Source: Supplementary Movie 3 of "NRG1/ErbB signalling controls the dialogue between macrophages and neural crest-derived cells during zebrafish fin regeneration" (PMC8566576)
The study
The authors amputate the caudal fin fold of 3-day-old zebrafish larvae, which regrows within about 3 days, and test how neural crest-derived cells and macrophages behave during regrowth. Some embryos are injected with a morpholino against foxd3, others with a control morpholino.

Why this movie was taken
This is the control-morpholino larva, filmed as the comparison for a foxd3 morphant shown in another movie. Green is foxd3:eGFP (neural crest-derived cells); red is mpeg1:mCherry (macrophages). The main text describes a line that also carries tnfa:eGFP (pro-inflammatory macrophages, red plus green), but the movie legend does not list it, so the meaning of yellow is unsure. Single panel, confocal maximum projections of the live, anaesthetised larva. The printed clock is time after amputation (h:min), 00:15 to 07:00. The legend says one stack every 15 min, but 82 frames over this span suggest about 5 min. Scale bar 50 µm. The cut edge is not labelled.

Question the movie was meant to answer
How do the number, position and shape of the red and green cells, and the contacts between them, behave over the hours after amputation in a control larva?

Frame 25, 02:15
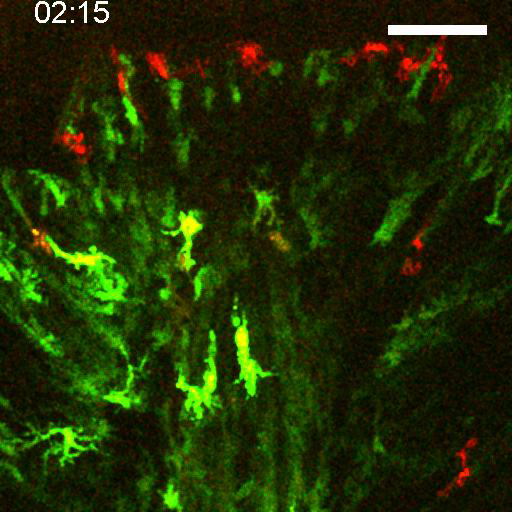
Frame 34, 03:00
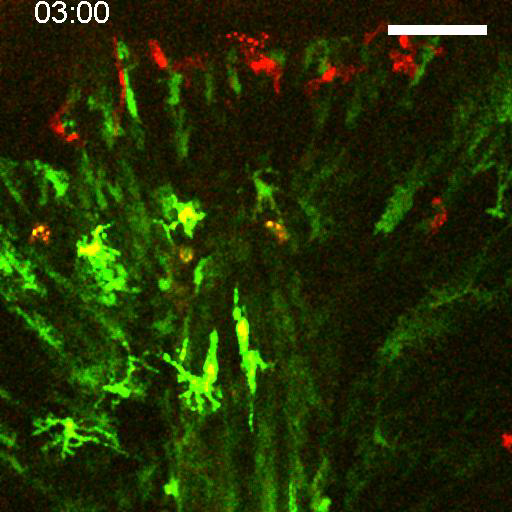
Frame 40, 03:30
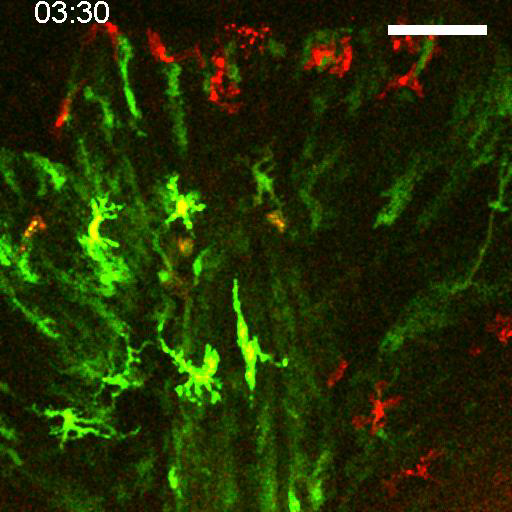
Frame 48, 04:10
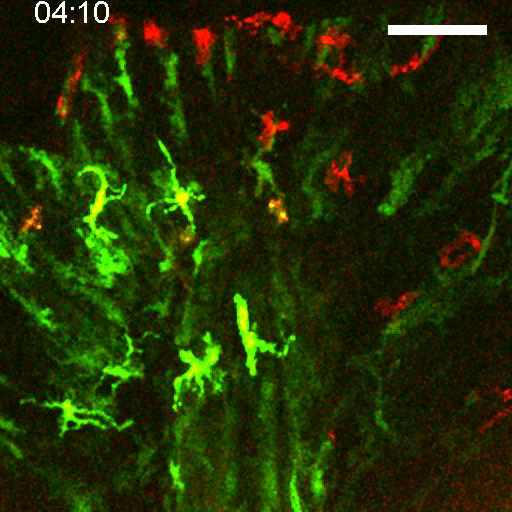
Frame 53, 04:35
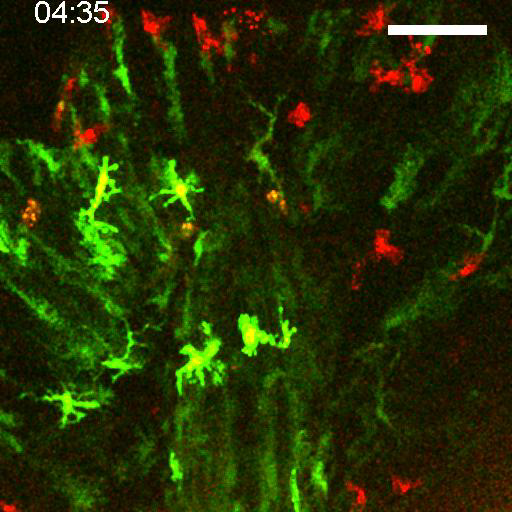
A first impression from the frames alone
A flank macrophage takes on mixed mCherry and eGFP signal after curling around an eGFP fragment. Seen: this macrophage sits beside an eGFP fragment from about 02:15 and curves around it by 02:55-03:05. By 03:20 it has straightened and the fragment is no longer distinct. From about 03:30 to 04:35 part of the elongated macrophage shows mixed signal, which most travelling macrophages lack. The notes recorded the lost fragment but not the later change in the macrophage. Inference: the cell may have taken up neural crest-derived material. If the line also carries tnfa:eGFP, it may instead have switched on that reporter, which would make it an inflammatory macrophage within hours of the cut. Overlap with a dim strand in the projection remains a strong alternative.

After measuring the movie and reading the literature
A macrophage overlaps a green strand, then leaves
A macrophage that looked yellow for about an hour had most likely only been lying over a fixed green structure: when it crawled away the green spot stayed in place and the cell looked red again.

The first reader saw a macrophage on the fin flank curl around a small green fragment, lose sight of the fragment, and then see mixed red and green in the macrophage. Had the green become part of the macrophage? The decisive z-slices are not available, so depth and true touching remain untested, and everything here concerns one cell in one larva.

The sequence of shapes is real. The macrophage arrives around frames 20-22, bends around the green spot in frames 32-36 and is a straight rod with yellow parts in frames 39-53. But the spot never vanishes. In the green channel alone, with local drift removed, it can be followed in 66 of 66 frames from 17 to the end, shifting slowly and smoothly. It belongs to a dim strand that is present before the macrophage comes and after it goes.

The departure is the test. Between frames 53 and 54 the macrophage's centre drops 14 pixels towards the body while the spot stays put; by frame 61 the cell is 41 pixels away. Leaving out the area near the spot, the cell's green excess is 10-28 in 16 of 16 frames of overlap, and at most 8.5 in 8 of 8 frames after departure. The leaving cell looks red, with the green behind it. This is the outcome the first reader said would refute the idea.

The measurement can see lasting mixed colour: an orange cell at the left edge has a median excess near 50 over 48 observations. Strong overlap is also fairly common, in 10% of 741 other macrophage observations, though these are not independent cells.

Two measurements go against me. Green excess during overlap reaches beyond the spot, which I attribute to the strand the cell lay along. And the spot dims by about a third (median 188 to 121) while a neighbouring strand does not, so loss of a minor part to the macrophage is possible, at about 6%. No green is seen leaving with the cell.

A switched-on tnfa reporter was a fair worry, because it begins about three hours after a cut. Its colour should travel with the cell, which it does not, and the movie legend does not list it, although the Fig. 4d caption is inconsistent.

The paper already plots macrophage contacts with neural crest-derived cells of this length. Neither other movie opened repeats the event. Verdict: most likely overlap in projection, at about 90%; uptake and activation are not supported.

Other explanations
1. Partial uptake of neural crest-derived material, about 7%. For: curling, stay of about 155 min (frames 22-53), spot dims from median 174 to 129 across the visit while the neighbour strand does not. Against: the spot stays distinct and most of it is left; it also dims before contact ends without a step, and the green is not seen leaving in the cell. Whole uptake is excluded by the spot remaining. 
2. tnfa:eGFP switch-on, about 1-2%. For: in that line some macrophages start eGFP from 3 hpA (PMC4521581). Against: legend of Movie 3 and the line printed over Fig. 4d lack that reporter, and the mixed colour does not travel with the cell. The Fig. 4d caption names the triple line, so the genotype is not beyond doubt. 
3. Bleed-through or compression as main cause, about 1-2%. Macrophages in dark surroundings have median excess 2.8. Compression blocks near moving cells are visible and may add blur in frames 46-47.

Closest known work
PMC8566576 (source; passages read, Figs 4 and 6 seen): nearest. Same system and contacts of this length; does not follow this cell. Nothing of weight is left as new. 
PMC4521581 (opened, passages read): tnfa:eGFP-F starts in wound macrophages from 3 hpA and is a membrane eGFP of the cell itself; here the green stays in the tissue. 
PMC4553390 (opened, passages read): microglia take up ablated-neuron debris within 20-30 min; here the green is not seen carried off. 
PMC5596562 (search opening only, not opened): pro-inflammatory macrophages in fin fold regeneration.

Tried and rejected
Whole uptake and reporter switch-on (spot stays, colour does not travel). Bleed-through as main cause. Drift as cause (local correction; neighbour strand moves only a few px). The wide-window spot follower of a check jumped to another point of the strand at some frames after 57, so a check (small window) replaces it. The looser mask of a check gave a residual excess of 13.4 after departure; a check shows that part is the rear of the cell still over the spot. Movie 4 bead brightness not used, because green fades from frame 1.

